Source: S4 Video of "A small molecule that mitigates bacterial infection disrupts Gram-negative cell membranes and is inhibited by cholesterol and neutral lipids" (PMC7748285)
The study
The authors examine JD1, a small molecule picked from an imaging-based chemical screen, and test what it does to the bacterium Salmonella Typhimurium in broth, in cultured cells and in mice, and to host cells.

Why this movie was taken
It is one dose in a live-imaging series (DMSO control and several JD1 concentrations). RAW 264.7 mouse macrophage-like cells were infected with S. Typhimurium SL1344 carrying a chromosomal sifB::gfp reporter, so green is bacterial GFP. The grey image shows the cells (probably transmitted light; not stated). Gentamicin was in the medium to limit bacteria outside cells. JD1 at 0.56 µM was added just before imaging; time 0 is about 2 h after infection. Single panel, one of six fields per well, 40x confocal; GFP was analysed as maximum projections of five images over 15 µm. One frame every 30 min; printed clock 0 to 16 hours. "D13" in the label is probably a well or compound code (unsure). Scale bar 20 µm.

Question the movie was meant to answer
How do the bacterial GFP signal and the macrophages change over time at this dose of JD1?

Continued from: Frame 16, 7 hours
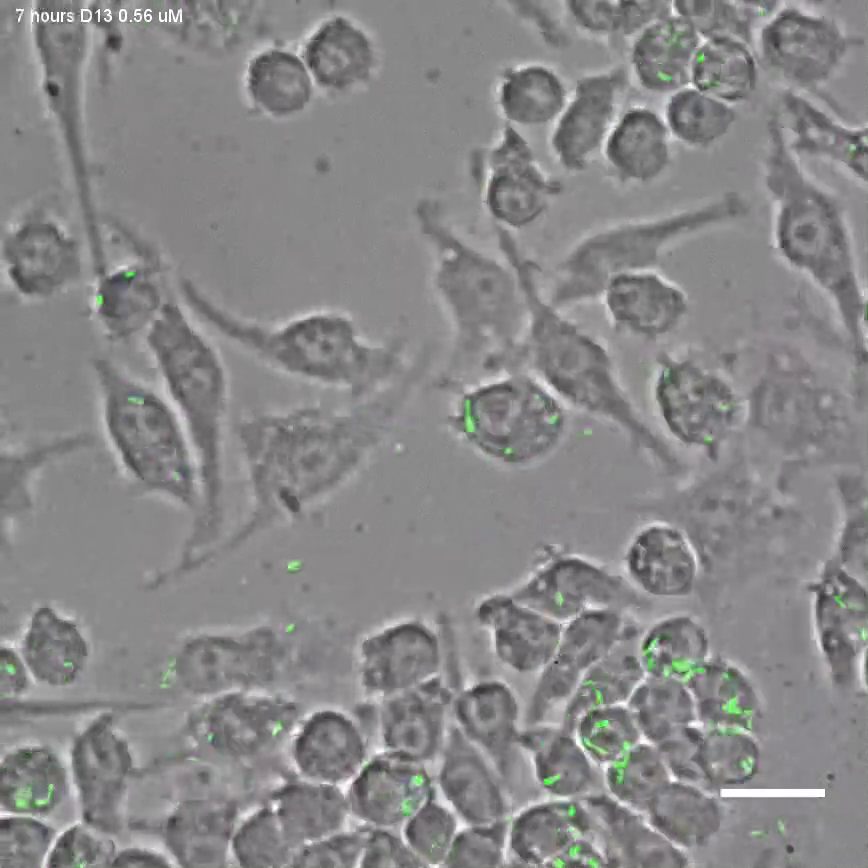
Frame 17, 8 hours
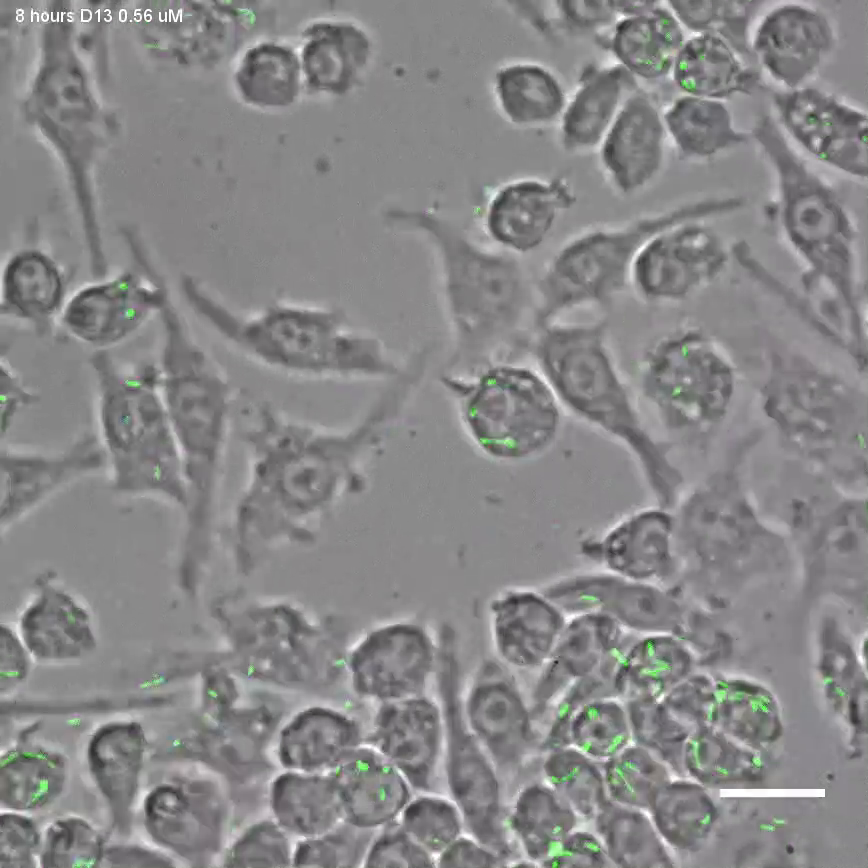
*Salmonella* signal is now eight to nine times its starting area across the field, and in the crowded cluster it resolves into separate rods spread through several hosts, about 10 h after infection. A DMSO-treated field started no brighter, yet by this clock it has risen about 40-fold and holds macrophages packed with bacteria, so growth here looks restrained.

The thick group at the contact between the upper host and its right-edge neighbour has loosened. The upper macrophage now holds several rods inside, and the right-edge hosts carry rods around much of their interior. Bacteria probably redistributed as their vacuoles moved, and no transfer between cells needs to be invoked. More cluster cells show multiple rods, consistent with slow replication, though turning hosts also bring different bacteria into the imaged depth. The short, separate rods argue against widespread filamentation.

The vacuolated, GFP-negative cell beside the cluster has apparently become a triangular macrophage with a knobbed projection and fewer obvious vacuoles, favouring digestion or reversible stress over death. Its infected neighbour flattened out, still carrying about one rod. Near the top, some rounded daughters are finally elongating, still without visible GFP. The central macrophage stays intact, but its bacterial signal is about half what it was four hours earlier, without any division to dilute it; killing, lower sifB expression or bacteria lost from view could explain that.

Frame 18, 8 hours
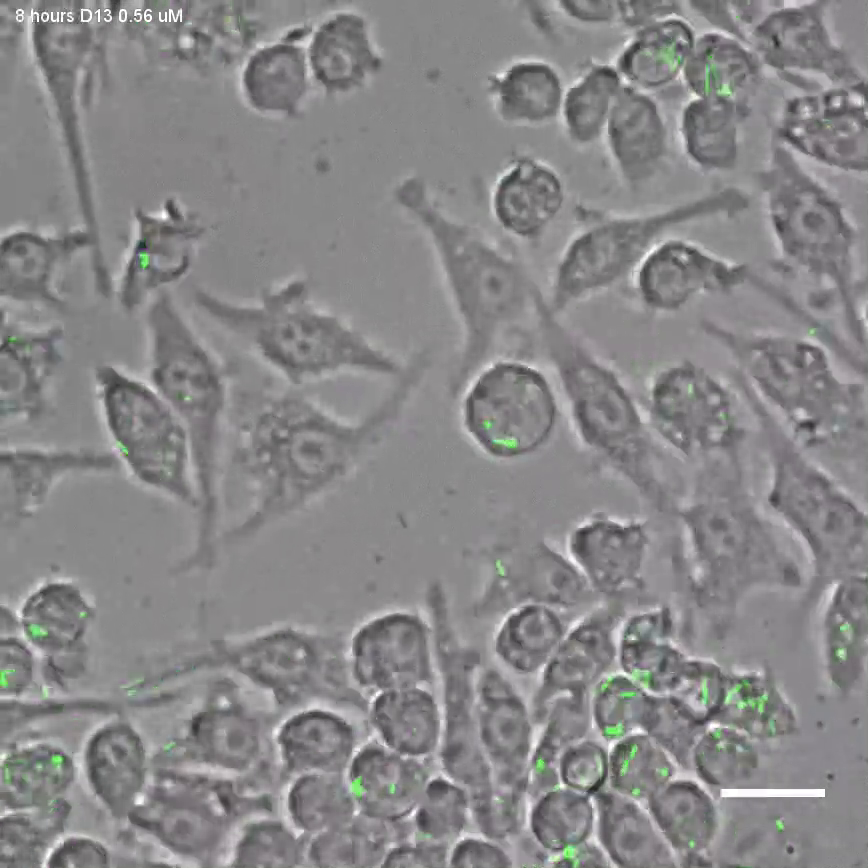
The crowded cluster shows the first sign that its most heavily infected macrophages may be under strain. The upper host, full of rods half an hour ago, has apparently given way to a dark, angular, refractile cell with little GFP inside, and the right-edge host has lost its smooth outline while keeping many rods. Death with shrinkage would fit, but so would vigorous ruffling, and earlier ragged cells recovered. Rods now in the round host just below may include some from the upper cell, but crowding hides any transfer. A small, thick-rimmed sphere nearby could be a dying cell or a large vacuole.

Elsewhere, the central macrophage has lost its projection and become a smooth sphere, possibly approaching mitosis, with fewer *Salmonella* spots in view. The triangular GFP-negative cell has broadened and ruffled, supporting reversible stress. An infected macrophage at the upper right has developed large refractile vacuoles, while GFP across the field is slightly lower than half an hour ago.

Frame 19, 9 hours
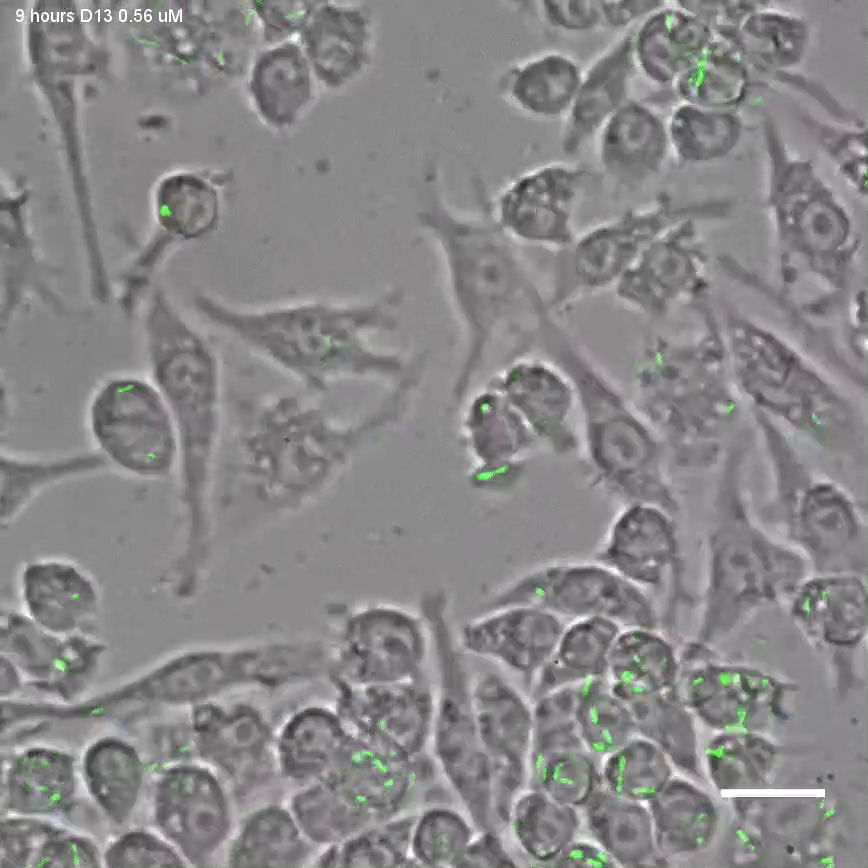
The central macrophage has divided, confirming that its smooth sphere was mitotic. Two smaller, ruffled daughters now stand in its place, and the brightest *Salmonella* group lies in a thin flap at the edge of one, while the other shows only faint signal, so the load was probably split unevenly again. The pair together carries about the same signal as the mother did. At the left, a tapered infected cell has become a smooth sphere with GFP near opposite ends and may divide next.

In the crowded cluster, a round, intact-looking macrophage full of rods lies where the dark, angular cell was. My suspicion of death there is weakened, though a neighbour could have moved in or engulfed the remains. In a host to the left, a tight clump has opened into many separate rods, probably through vacuole dispersal.

*Salmonella* signal has also brightened in a granular, flat macrophage at the top left, where weaker rods were already visible, and increased near the lower-right corner. Replication or rising sifB expression could explain this, as could bacteria entering the imaged depth or arriving with moving hosts.

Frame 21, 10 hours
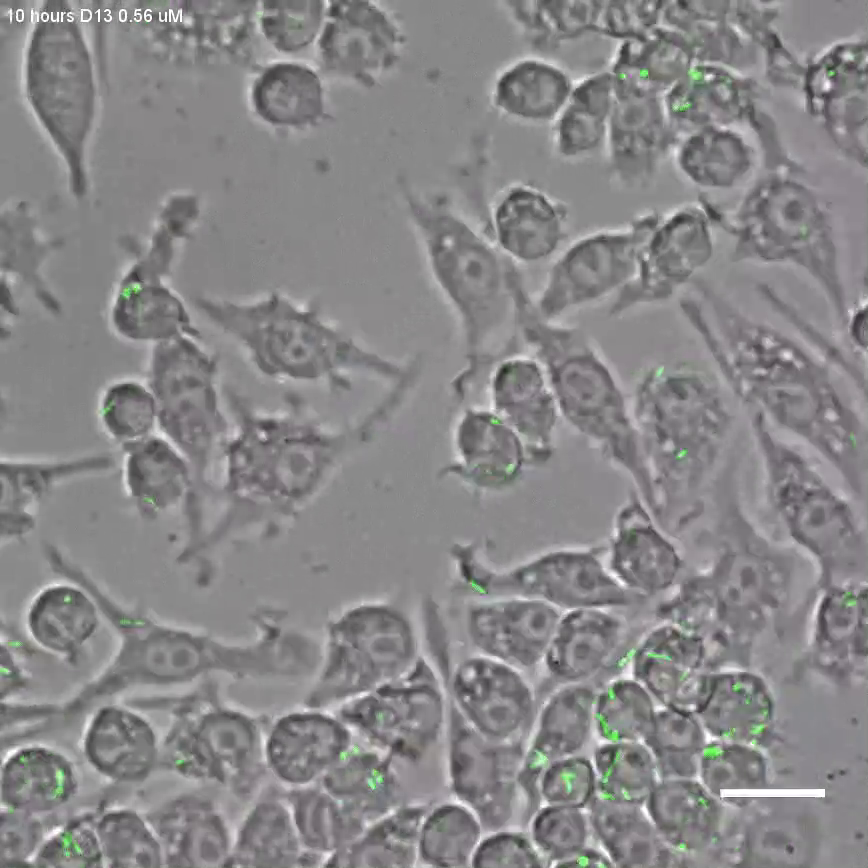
The left-hand sphere was indeed mitotic: it has become two daughters, each carrying about one GFP-positive *Salmonella*. The bacteria lay near opposite ends beforehand, so each daughter probably inherited the one on its side, making this split more even than earlier ones. Beside the dividing line of the central pair, the thin flap has retracted, and its bright group has given way to smaller rods within the lower daughter. The pair's combined GFP area has dropped to about a third in this hour. Splitting bacteria between daughters cannot lower that total, so bacterial loss, fading sifB-driven GFP or movement out of depth is needed.

In the crowded cluster, the ragged right-edge host has rounded into a smooth sphere with rods around its periphery, so its earlier outline probably reflected ruffling, not death. The macrophage above it now contains a folded, refractile body and shows fewer rods. It may be engulfing debris or becoming vacuolated itself.

The extra signal I noted at the top left and lower right has largely faded, which favours movement through the imaged depth or field over growth. *Salmonella* persists in its existing hosts, but total signal is about a quarter below its 8-hour level, so the rise appears to have stopped.

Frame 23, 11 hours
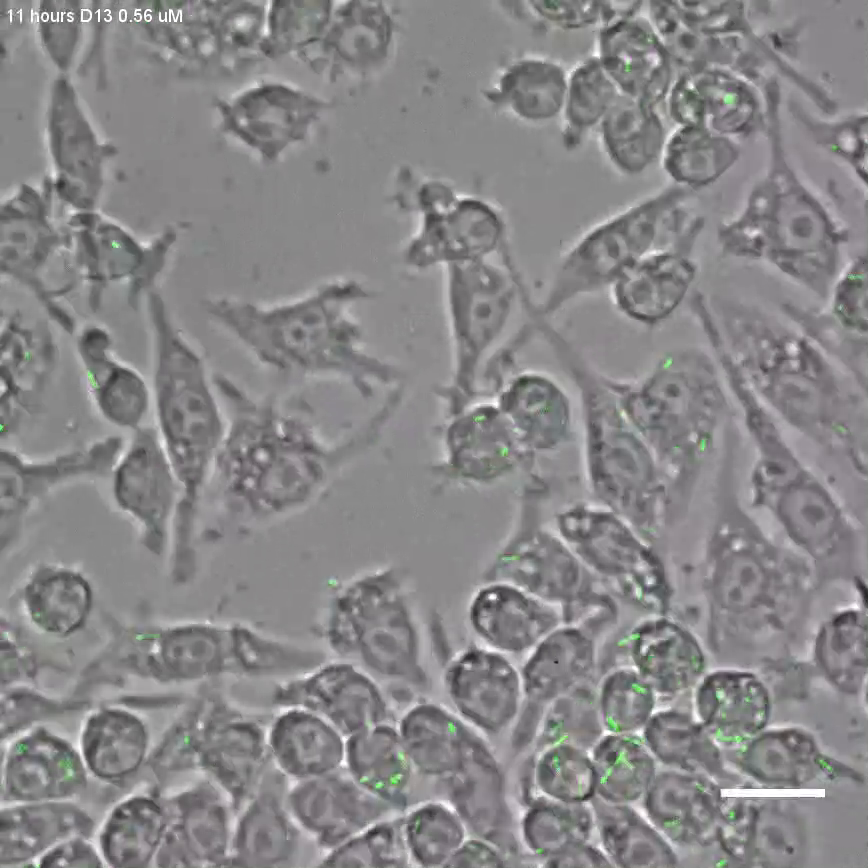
*Salmonella* signal is now clearly falling while its macrophages stay intact: about 13 h into infection, GFP area across the field is little more than half its 8-hour level. A DMSO-treated field went on rising over the same hours, with hosts packed full, so JD1 probably restrains or kills bacteria here, though weaker sifB expression could add to the loss. What remains is mostly separate rods in the same heavily infected hosts.

In the crowded cluster, the folded, refractile body has gone from the macrophage above the right-edge sphere, which is now smooth and round with rods near its periphery. It may have digested debris, or the fold may have been a ruffle; either fits better than progressive damage. A neighbour below the sphere has elongated with rods near its tip, probably carrying bacteria along as it respread.

Just above the cluster, the macrophage with one rod in its projection rounded and then flattened, still showing one rod, so it gives no evidence of bacterial growth. Its companion lengthened and filled with refractile vesicles, some beside GFP, suggesting active phagolysosomes or early stress.

The left-hand daughters are diverging: one keeps a rod at its edge beside a new knob, while the other has elongated and lost visible signal. Loss of the bacterium, weaker sifB expression or movement out of depth could explain that. A GFP-negative round daughter near the top has finally respread.

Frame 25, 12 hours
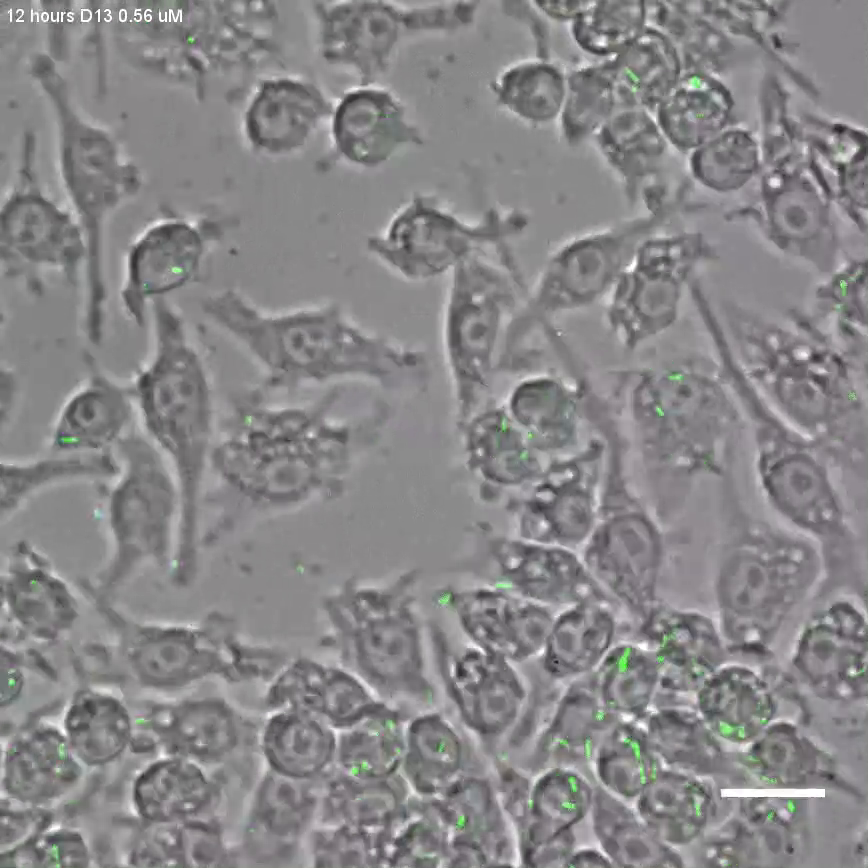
The macrophages are becoming more vacuolated about 14 h into infection, while *Salmonella* persists in much the same hosts. Refractile vesicles now crowd around the nucleus of the flat, largely GFP-negative macrophage left of centre and fill several lightly infected cells above the crowded cluster. Because lightly infected cells are affected too, heavy bacterial load alone does not explain this. DMSO-treated macrophages at the same clock are similarly vacuolated, including many without GFP, so JD1 is not needed to explain it either. Macropinocytosis, digestion or lysosomal stress in activated, crowded cells could.

In the cluster, the macrophage above the right-edge sphere briefly spread over it, then became ragged and vacuolated, so progressive damage is possible after all. Nearby hosts contain thick or aligned rods, consistent with modest replication or shifting vacuoles.

The two central daughters rounded and bacteria gathered at their contact, then separate rods reappeared, mostly in one ruffled cell, without evidence of transfer. On the left, the rod-bearing daughter lost its knob, while an infected neighbour rounded, perhaps before division.

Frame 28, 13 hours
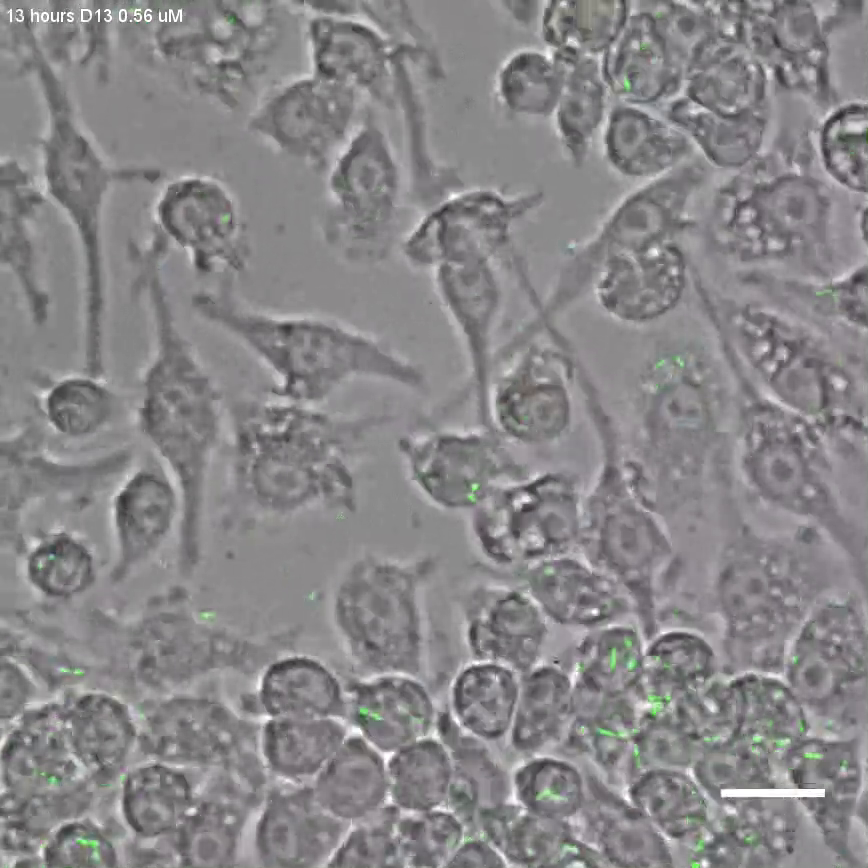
*Salmonella* have spread out inside the crowded cluster's hosts over this hour with no clear overall gain, about 15 h into infection. The thick group in the upper host became separate rods, while the right-edge sphere flattened and its peripheral clump scattered. Vacuole transport and host respreading probably explain both. Thin, straight GFP lines near cell borders could be rods end to end or short filaments.

The ragged macrophage above that sphere has probably rounded up, weakening the case for progressive damage, though crowding obscures its identity. On the left, the rounded infected host ruffled, elongated and rounded again without dividing, so the mitosis I suggested looks wrong; its signal is now faint.

Vacuolation persists but is patchy. A macrophage above the cluster has larger refractile vacuoles, perhaps from macropinosome or lysosome fusion, while both round GFP-negative cells near the top have respread. A large, refractile sphere at the upper right could be mitotic or swollen by damage.

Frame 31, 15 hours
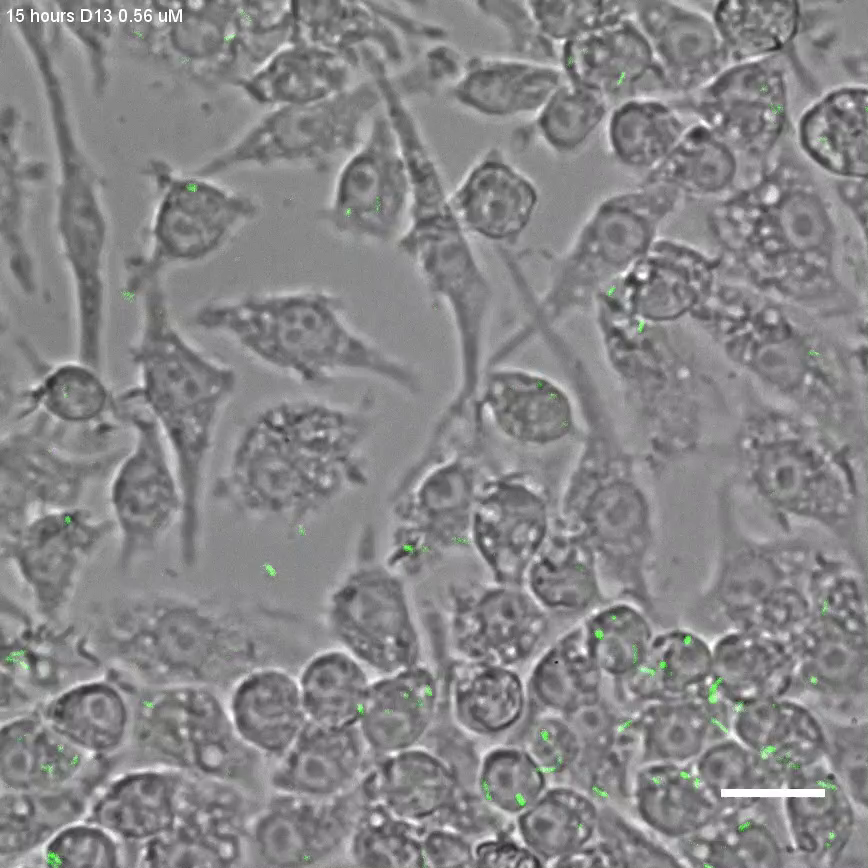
*Salmonella* persists about 17 h into infection, but its hosts are redistributing it more than it is visibly multiplying. In the crowded cluster, the thick groups have opened into short rods and spots, and several round macrophages now carry a few each. Vacuole transport, host movement or unseen division could explain this, with slow replication balanced by dilution or clearance also possible.

Vacuolation is still dynamic: above the cluster, the macrophage with large refractile vacuoles rounded around them, then elongated as they became less prominent, favouring digestion or reversible stress over lysis. Its infected neighbour retracted, leaving GFP in a ragged trailing edge. On the left, the repeatedly rounding host has respread with one small spot.

The large upper-right sphere has stayed round and undivided for over an hour, so swelling or arrest now seems likelier than normal mitosis. A rod in open space also persists without obvious growth; its GFP may be left over from intracellular sifB expression.

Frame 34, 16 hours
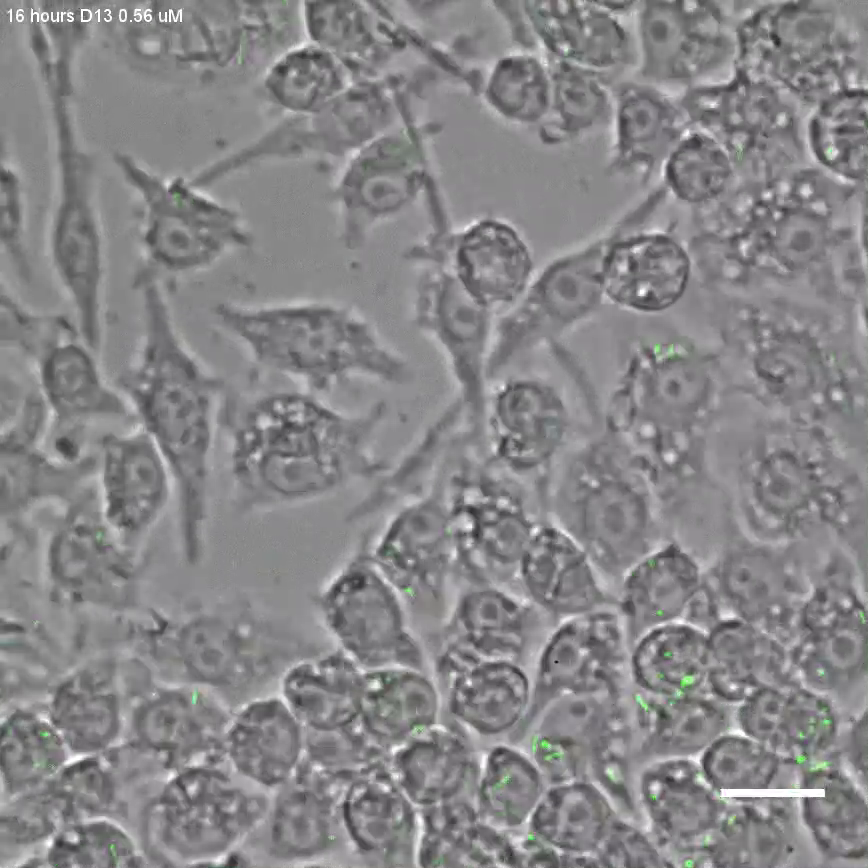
*Salmonella* persists to about 18 h after infection without overrunning the macrophages, and its GFP area has roughly halved since 15 hours, to under a third of the 8-hour level. Part of that last drop came in one half-hour step when the image also softened, so its exact size is uncertain, but the decline since 8 hours is not. In the lower crowded cluster, rods first lined one host's periphery, then gathered into a tight group on one side. That fits vacuole transport or host reshaping better than growth. The open-space rod has vanished, probably by drifting away or out of depth, so its earlier persistence says little about viability.

Vacuolation remains dynamic. Above the cluster, refractile vesicles in one macrophage gave way to one large bright vacuole, probably by fusion, before the cell spread and became granular. The flat cell left of centre has developed larger vacuoles around its nucleus, while a ruffled upper-right macrophage rounded up, full of vesicles. Macropinosome or lysosome fusion could explain these changes.

The large upper-right sphere still has not divided, supporting swelling or arrest, but widespread lysis is absent. In a DMSO-treated field at this clock, by contrast, many macrophages are solid with bacteria and rods spread between cells. JD1 therefore probably holds the infection down, whether by killing bacteria, stopping their growth or lowering sifB expression; host division alone cannot lower the field's total.

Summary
*Salmonella* survives inside macrophages by turning on SPI-2 genes, including sifB, and remodelling its vacuole. GFP therefore reports both bacterial number and activity of this programme. Macrophages counter with lysosomal attack, while their own division dilutes the load per cell. At 0 hours (about 2 h after infection), a minority of macrophages held small puncta. *Salmonella* signal then rose steadily, to eight to nine times its starting area at 8 hours, mostly in hosts already infected and especially in the crowded cluster, through replication, sifB induction or both. It then fell to little more than half that level by 11 hours, held roughly steady to 15 hours, and ended at under a third by 16 hours. Throughout, rods clumped and dispersed, probably as their vacuoles moved. Macrophages stayed motile and divided: by 9 hours the central infected host had become two daughters, with bacteria apparently shared unevenly. By 16 hours macrophages were far more crowded and many were vacuolated. Several cells that looked ragged or shrunken apparently recovered, and widespread lysis never appeared.

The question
At this dose the bacterial signal rises for 8 hours and then declines, while the macrophages multiply, stay motile and do not visibly die in numbers. The study's other fields show what this means. In DMSO, GFP starts equally low but never stops rising: about 40-fold by 8 hours and over 200-fold by 16 hours, with macrophages packed full and rods spreading between cells. At 0.06 µM JD1 one pair of hosts still fills with bacteria; at 0.18 µM the rise largely levels off after about 9 hours; at 0.56, 1.7 and 5 µM signal peaks around 8–9 hours and then falls. JD1 therefore probably restrains *Salmonella* here, in line with later work describing it as a membrane-damaging compound that enables killing of *Salmonella* in macrophages (PMC8510524). The movie cannot say how much of the fall is killing, lower sifB expression, bleaching or bacteria leaving the imaged depth. Host division alone cannot lower the field's total. The evidence is one field per dose, starting loads differ, and the last drop coincides with a softer image.

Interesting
1. The central macrophage loses bacterial signal before it divides. Its GFP area more than tripled by about 4–6 hours, was back to half by 8 hours while it was still one cell, and fell to about a third again within an hour or so of division at 9 hours. Dilution cannot explain the first fall, so clearance or fading expression in a single host is likely; uneven sharing then leaves one daughter with little. I am fairly confident of the trend, less of the cause. A constitutive bacterial marker beside sifB::gfp, with full-depth imaging and a viability dye, would separate death from reporter shut-off.

2. Vacuolation becomes prominent late, including in macrophages with little or no GFP (left of centre, 11 and 16 hours). DMSO-treated cells do the same from about 8–12 hours, so it probably reflects infection-conditioned activation, macropinocytosis or crowding more than JD1. Uninfected cells with and without JD1, labelled with fluid-phase dextran and LAMP1, would test this.

3. Some *Salmonella* form long curved or straight signals (up to about 14 µm at 7 hours; also around 13 hours) amid short rods. These may be chains within tubular vacuoles or filamentous cells from division stress. I moderately favour chains, since the curved strand gave way to short segments. Long strands also occur in DMSO hosts at 11 hours, so they are not specific to JD1. Membrane and DNA stains with faster, higher-resolution imaging would resolve septa.

